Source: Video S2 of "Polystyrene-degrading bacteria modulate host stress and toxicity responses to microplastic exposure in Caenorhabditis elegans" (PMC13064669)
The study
The authors feed C. elegans different bacteria (E. hormaechei LG3, B. amyloliquefaciens SCGB1 or E. coli OP50) mixed with laboratory-made 1-µm polystyrene microspheres (Mi-PS), and study how bacteria, particles and the worm affect one another. They mainly use worm strain AU37, which has compromised p38 MAPK signalling.

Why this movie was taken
To watch Mi-PS and worms directly. Mi-PS carry a red fluorescent dye inside the particle core, so bright spots report particles; no other marker is described. Two panels are stacked: A (top), under bacterial feeding conditions, labelled "Before Mi-PS is localized in the gut"; B (bottom), labelled "localized Mi-PS in the gut". The white arrows are not explained. Worm strain, bacterial strain and dose are not stated for this movie. The supplement gives a 15-min time-lapse played in 30 s (30× speed), in the text for B; whether this also applies to A is unclear. No clock or scale bar is visible in the frames supplied.

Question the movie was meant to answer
Where are the particles relative to the worm in each panel, and do they change position over time?

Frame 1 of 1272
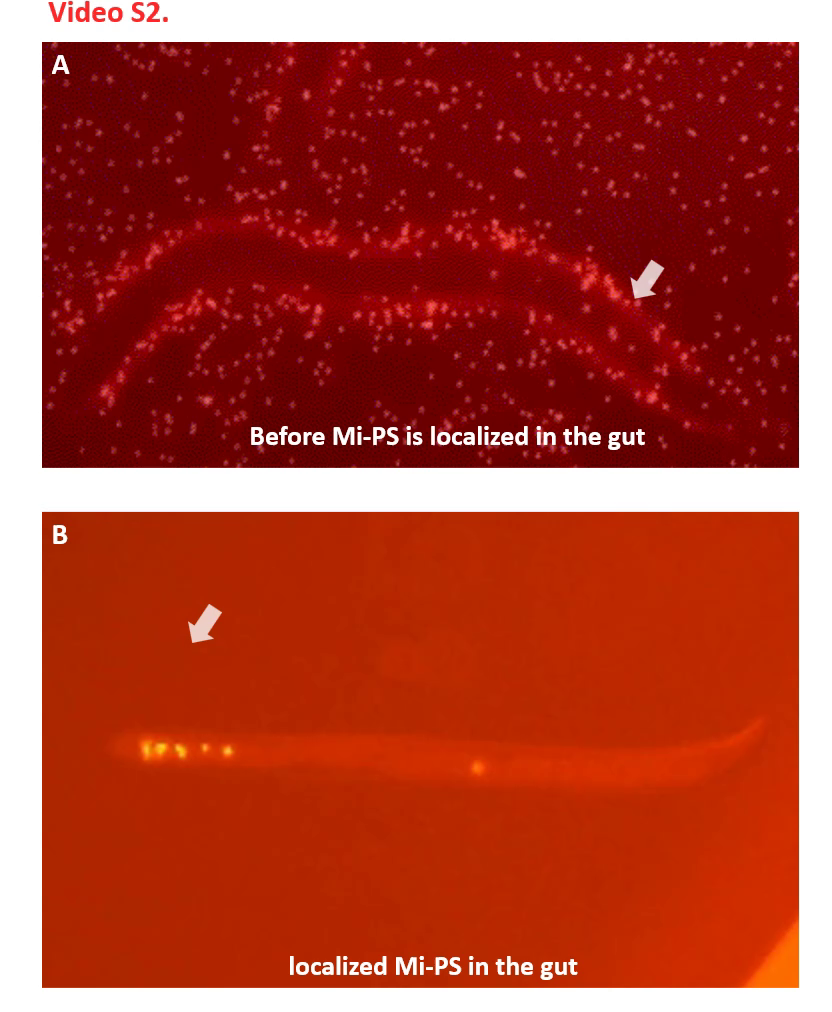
C. elegans feeds by filtering: its pharynx pumps in fluid with suspended particles, traps those of bacterial size, crushes the bacteria in the grinder and passes the contents into the intestine, a tube of epithelial cells running to the anus. The defecation motor program, about every 45 s in healthy wild-type worms, drives contents forward and back along the lumen and expels only part of them (PMC9492717). A 1-µm Mi-PS particle is about as wide as a bacterium, so the worm can swallow it, but it cannot digest polystyrene. The movie asks whether particles stay outside or enter the gut, and whether they then move or are retained.

In A, most particles are outside: they are scattered around the worm and crowd along both flanks, stuck to the cuticle or collected in the liquid film beside it. The trunk is a dark band with a few fainter spots inside its outline toward the tapered end; one frame cannot tell whether these are swallowed or lie above or below the body.

In B, the worm carries a short row of bright Mi-PS spots near its blunter end and one spot near mid-body, with none evident outside. The row lies along the body axis, as expected for cargo in the gut tube. If the tapered end is the tail, the row probably occupies the pharynx or anterior intestine, but no pharyngeal bulb is resolved to confirm this.

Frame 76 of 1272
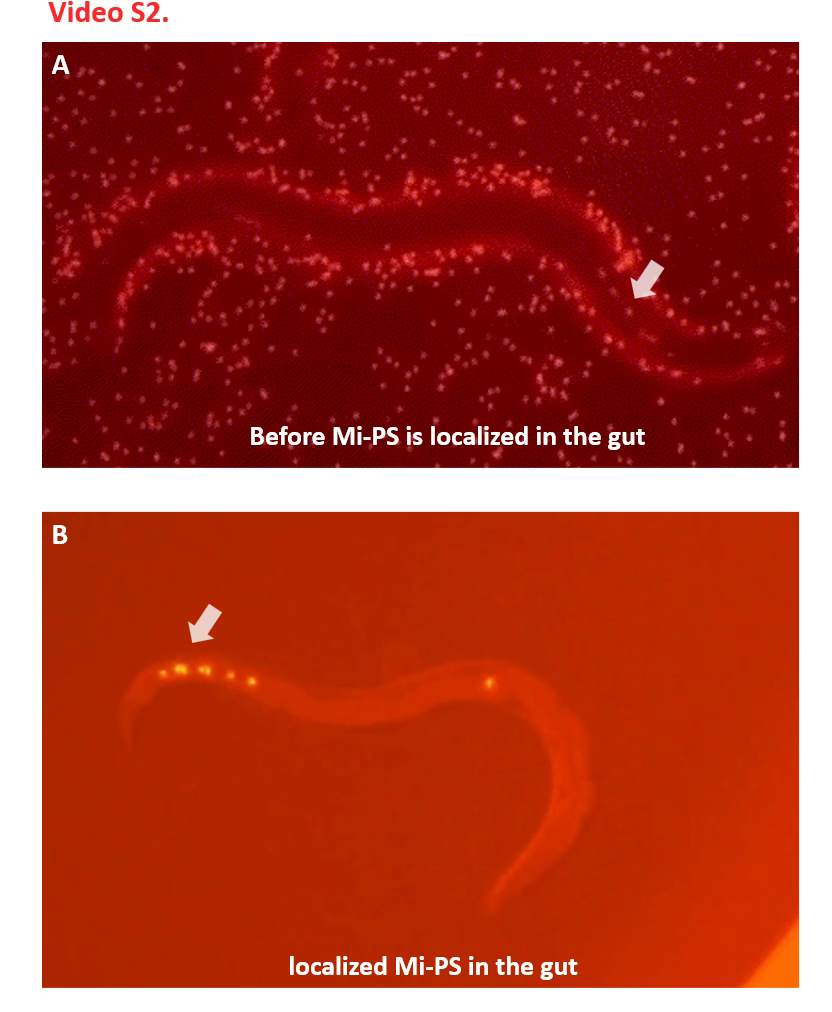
In A, the worm moves Mi-PS along the inside of its body. Faint spots in the trunk near the tapered end first sit still, then shoot inward along the midline, smearing into streaks. They cross a stretch of about five body widths in about 40 frames, and separate spots reappear far along the trunk. The spots follow the body's curve and overtake the flank clusters, while particles outside show no such run, so this is best read as flow in the gut lumen. If the tapered end is the head, swallowed cargo is being driven backward through the intestine; if it is the tail, contents are being pushed forward, as the first step of defecation does in other worms (PMC9492717). Meanwhile worm and surrounding particles drift together by nearly a body width, while the tapered end curls, then sweeps outward on its own.

In B, the worm carries its Mi-PS through body bends without visible transport. The end bearing the row curls until its spots blur together, then reopens; the opposite end later swings into a hook. The row keeps its order and the mid-body spot its distance from it, so bending by the body-wall muscles does not flush this cargo. The interval is too short to show lasting retention. The end near the row is drawn out into a slender tip, so it could be the tail and the row could lie in the posterior intestine.

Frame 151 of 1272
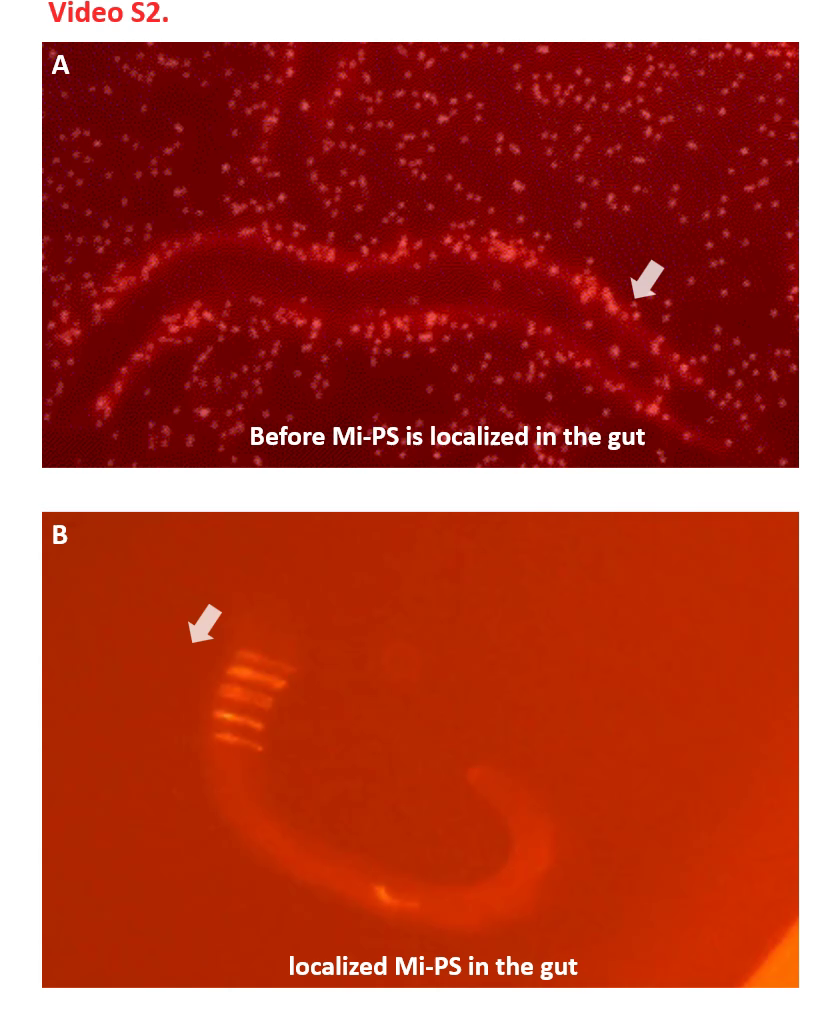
In A, a second pulse of Mi-PS runs inward from the tapered end along the trunk, again as faint streaks on the midline. The first batch, now a short file of spots in the far trunk, creeps farther from the tapered end, then speeds up and streaks away round the bend, and a cluster appears in the far end of the body. Outside particles are almost still by then, so cargo moves through the worm in stop-and-go pulses, always in one direction. No spot is seen leaving the body. A second worm meanwhile comes up to the trunk, their particle-free bands join and the Mi-PS lining parts at the contact, as two merging liquid films would look, though pushing is possible. The panel then jumps back to its opening pose, a replay and not a movement of the worms.

In B, the worm thrashes: body-wall muscles straighten the trunk, bend it again, then swing it fast enough that the five spots of the row smear into parallel streaks. The streaks are similar in length and direction, so these Mi-PS travel with the surrounding body, not separately along the lumen. The mid-body spot smears along a different, kinked path because that segment moves differently. The row still has five members, so no loss from it is evident.

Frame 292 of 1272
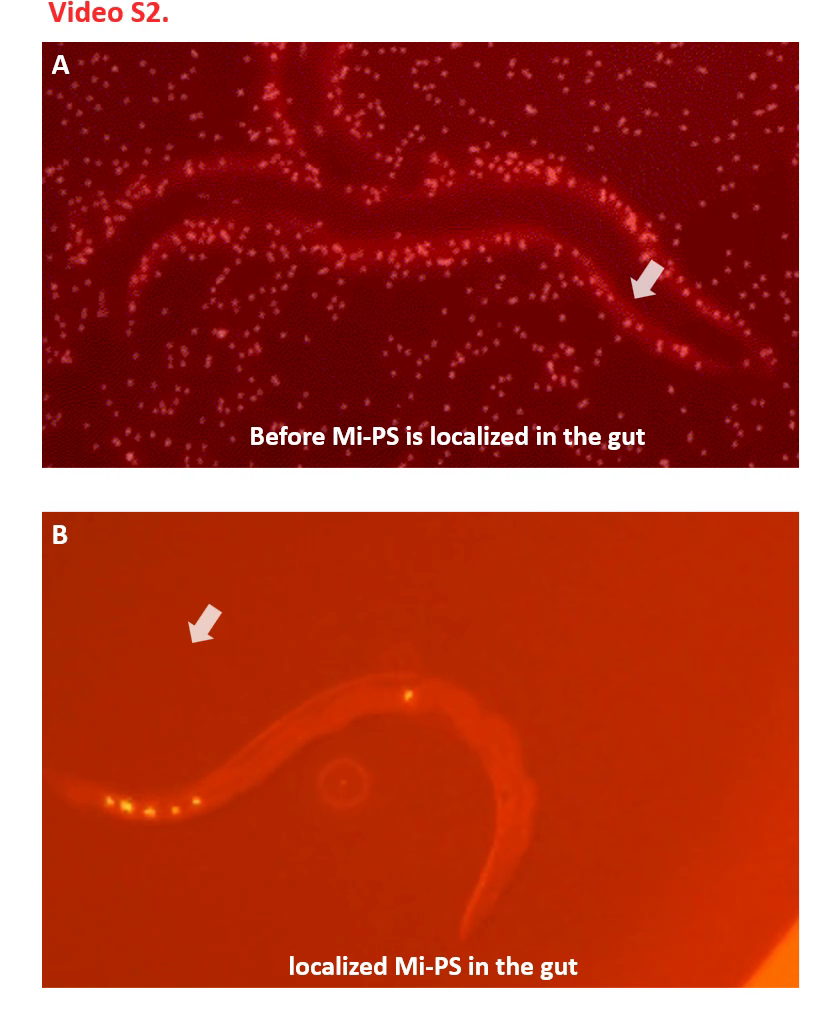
In B, the worm reverses its body curve from a U into an S, then tightens the bend at the end far from the row, flexing with little net travel. All five Mi-PS spots stay in order along the body, and the mid-body spot keeps roughly the same distance from them, so muscle contraction again changes posture without visibly moving cargo through the lumen. Spots held by mucus, bacteria or the gut wall would fit, but so would an interval too short for transport. Both ends of this worm taper to a point, so the row could be anterior or posterior. An out-of-focus ring with a central dot, probably a free particle at another depth, begins to drift past.

A plays the same short clip again from start to finish: shared drift of worm and particles, a curl and outward sweep of the tapered end, two inward pulses of Mi-PS inside the trunk, and contact by the second worm at the end. It therefore adds no second observation, but it confirms the order: the first pulse starts while the tapered end curls, and the second comes after that end has extended and the field has nearly stopped. Contrast with B is now plain, since A's internal cargo moves and B's does not.

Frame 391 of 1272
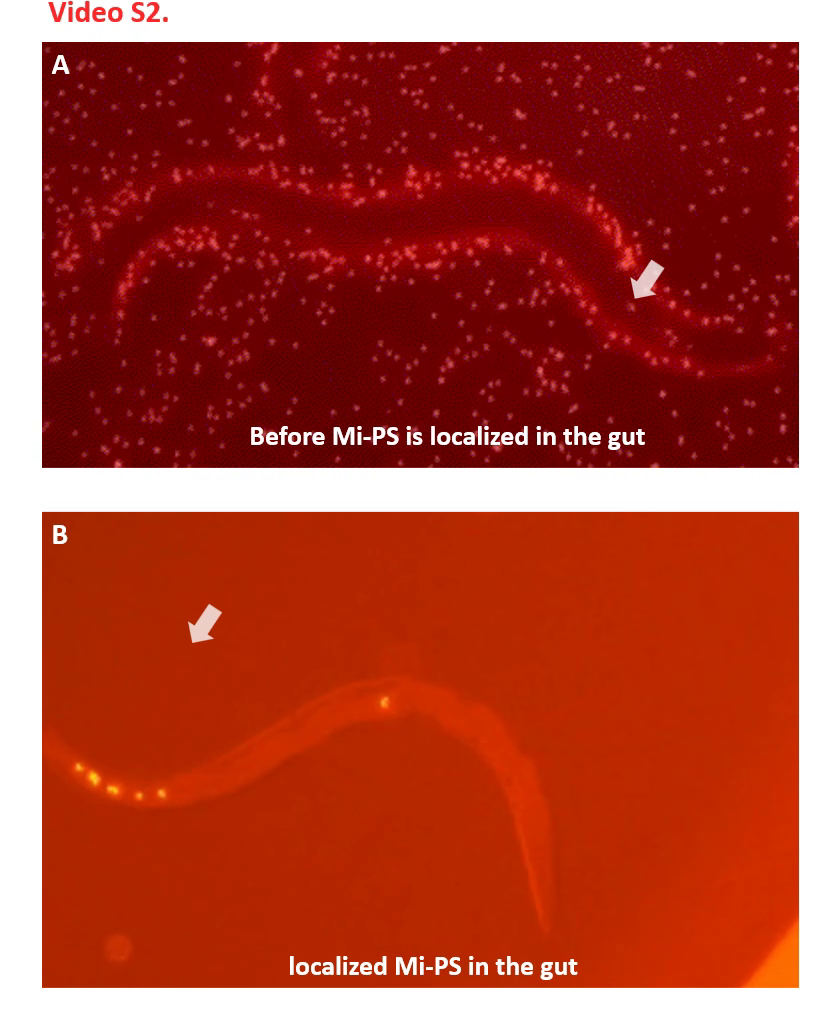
In B, the worm unhooks its far end and slips slightly lengthwise, with the row end leading, after one brief jerk. All five spots keep their spacing, and the mid-body spot moves with its tissue. Meanwhile an out-of-focus ring, perhaps a free particle, drifts from one side of the worm to the other, showing that the cargo is carried by the body, unlike loose material outside.

In A, the clip restarts and replays the first inward pulse: spots waiting near the tapered end streak along the midline and separate again far along the trunk, while that end hooks, whips quickly enough to blur and recurves. The jump at the restart only looks like a sideways swing of the trunk. Afterwards free particles and both flanks shift by nearly the same amount, about one body width, so most trunk displacement is shared drift and cannot show that flank Mi-PS are stuck to the cuticle. The tapered end does move on its own, and its lined edges bend with it, which fits particles held at the surface or in its liquid film.

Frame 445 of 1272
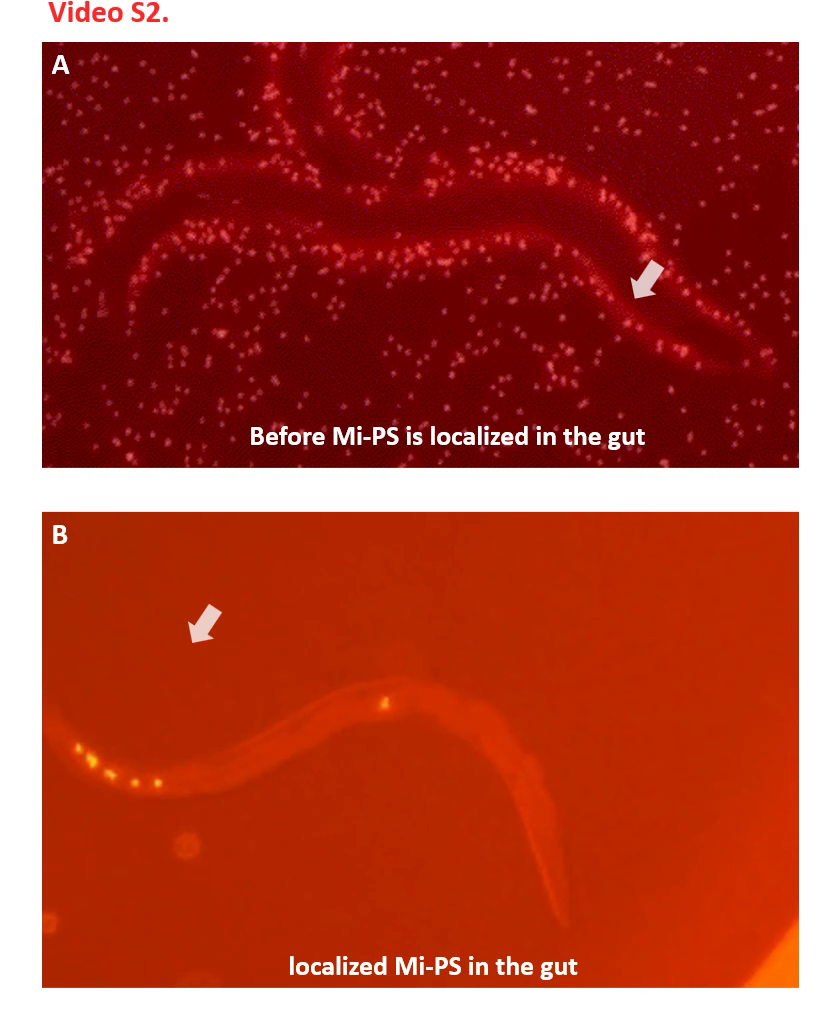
In A, the replay reaches the approach of the second worm, which comes up until its near end meets the trunk of the first. Their particle-free bands join, and the Mi-PS lining the newcomer's edges run into the trunk's flank, leaving a gap in the particle line at the contact. Two liquid films merging around the worms would explain this, although a body simply pushing particles aside could look similar. Inside the trunk the second pulse of Mi-PS again runs inward from the tapered end, and the file of spots in the far trunk creeps on, then streaks away round the far bend. Cargo inside therefore keeps moving while the tapered end merely relaxes into a straighter reach. No particle is seen passing through a mouth, so the entry step itself is still missing.

In B, the worm is quiet: slight bending carries the five-spot row sideways and swings the far tip outward, while the mid-body spot stays nearly fixed. Spacing and order persist, so no gut transport is evident. Outside, the blurred ring drifts steadily toward the body and others appear, suggesting fluid flow that leaves the row and mid-body spot undisturbed, as expected for particles inside the worm.

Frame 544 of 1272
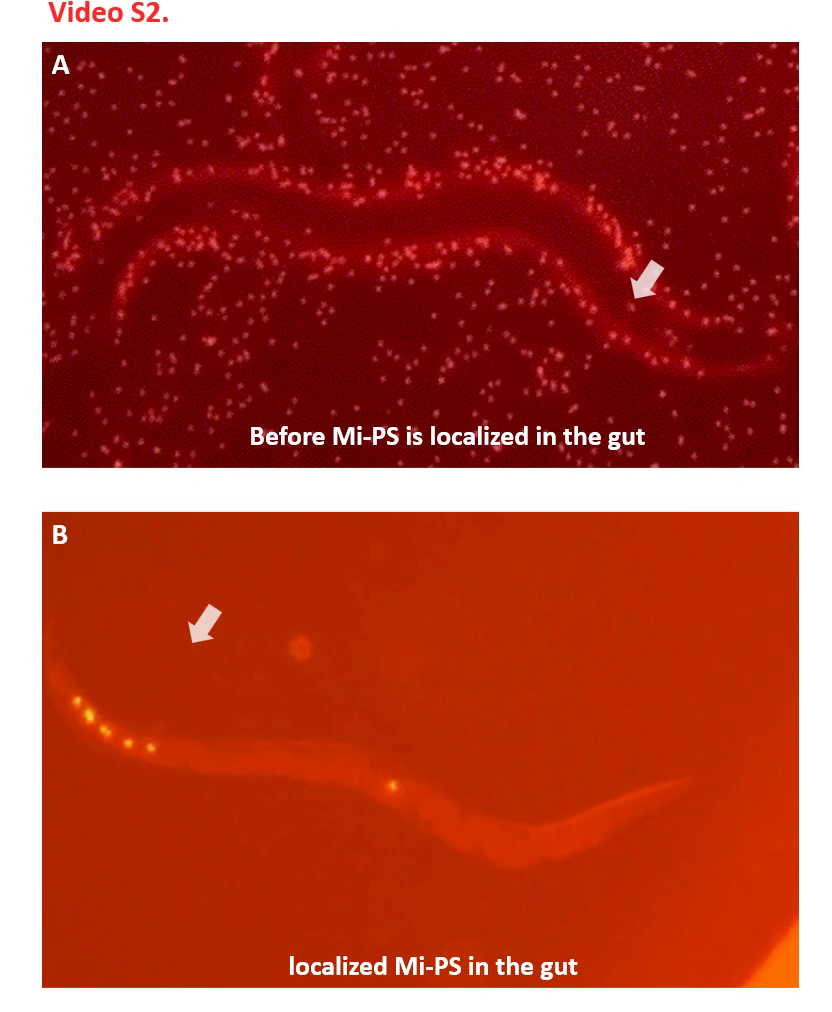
In B, a body bend reverses: the far tip swings to the opposite side and mid-body goes from crest to slope, yet spacing among the five spots and their distance from the mid-body spot are essentially unchanged. The blurred ring crosses the worm's outline at steady speed without deflection, so it probably drifts at another depth. If the 30× speed holds, several minutes have elapsed. Healthy wild-type worms repeat the defecation motor program about every 45 s, pushing gut contents forward and back before expelling some (PMC9492717), so several cycles may have passed without visibly shifting this cargo. That makes retention more likely, if the stated scale is right and this worm was defecating.

In A, the two worms do not part: the clip jumps back to its start, where they are still separate. It then replays the shared drift and the first inward pulse of Mi-PS from near the tapered end to the far trunk. Worm A thus shows that luminal particles can travel far along the body, which makes the stillness of B's spots more telling.

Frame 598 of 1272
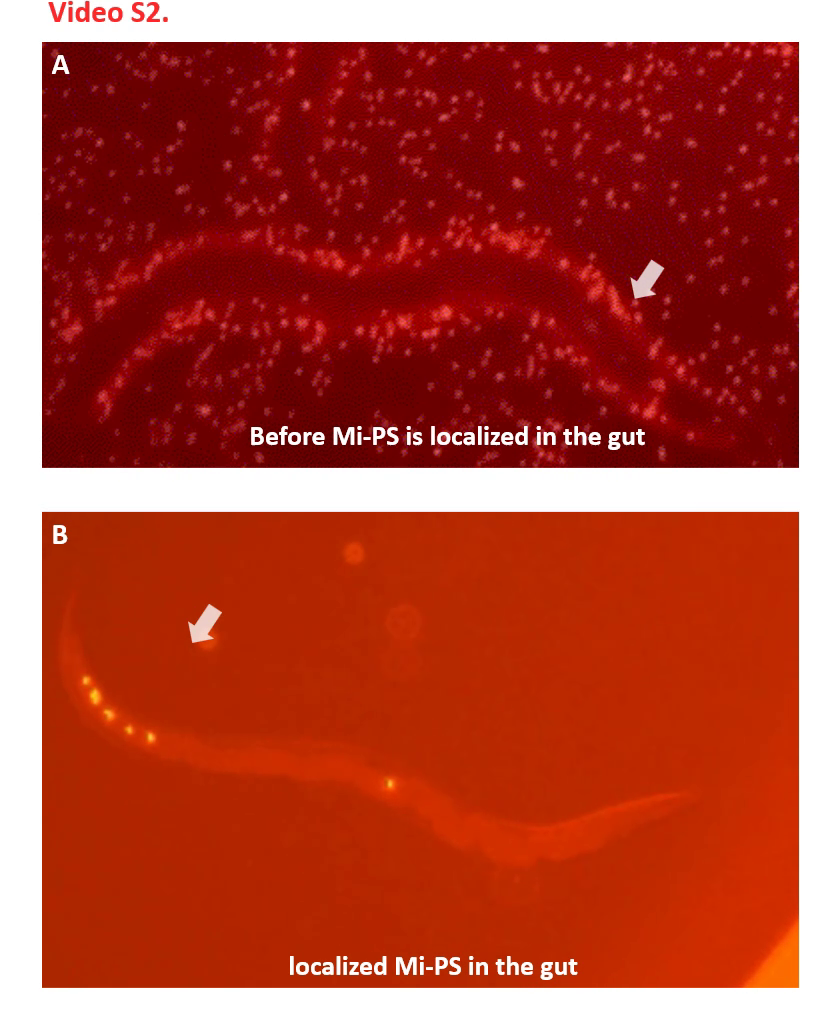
In B, the worm rests more than it crawls, and its Mi-PS stay put. The slender end near the row swings slightly inward, carrying all five spots with their spacing intact, while the mid-body spot barely moves. Blurred rings outside, one emerging beside the row, drift steadily in parallel. They look like loose material in flowing fluid, not expelled cargo, since the row loses no spot. The row spans roughly a tenth to a fifth of body length from the near tip. That fits the region of the pharynx-intestine junction if this is the head, or the posterior intestine if it is the tail. On the stated scale several more minutes have passed, so retention gains weight.

A replays its second half. The tapered end relaxes from its recurve into a straighter reach, the second pulse of Mi-PS runs inward along the trunk, the earlier batch leaves the far trunk round the bend, and the second worm makes contact. The late jump is the clip restarting, so the worms are not seen separating.

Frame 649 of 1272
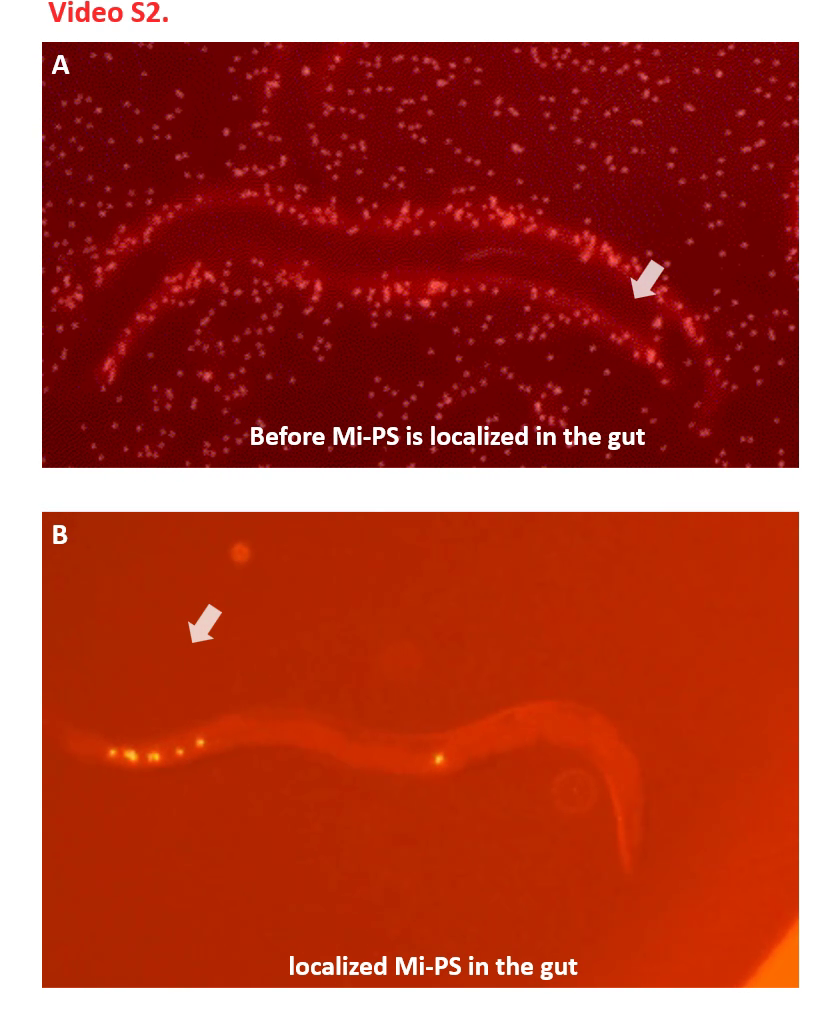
In B, the worm breaks its rest with a burst of body-wall muscle contraction. The end bearing the row first curls inward, then sweeps out fast enough to smear its spots into streaks; the trunk settles into an S while the opposite end tucks into a hook, then partly opens. All five Mi-PS spots reappear in order, with row length and distance to the mid-body spot nearly unchanged. Even this vigorous bending therefore drives no visible transport. Rings outside continue their parallel drift, so the flow moving loose material does not reach the cargo, which is probably held in the lumen or against its wall.

In A, the replayed clip reaches the start of the first pulse. Spots that had sat still inside the trunk near the tapered end lengthen into streaks and move inward along the mid-trunk, while that end curls from an outward reach. Worm, flank particles and free particles drift together, but the streak moves along the body relative to all of them. It is therefore best read as Mi-PS carried in the gut lumen.

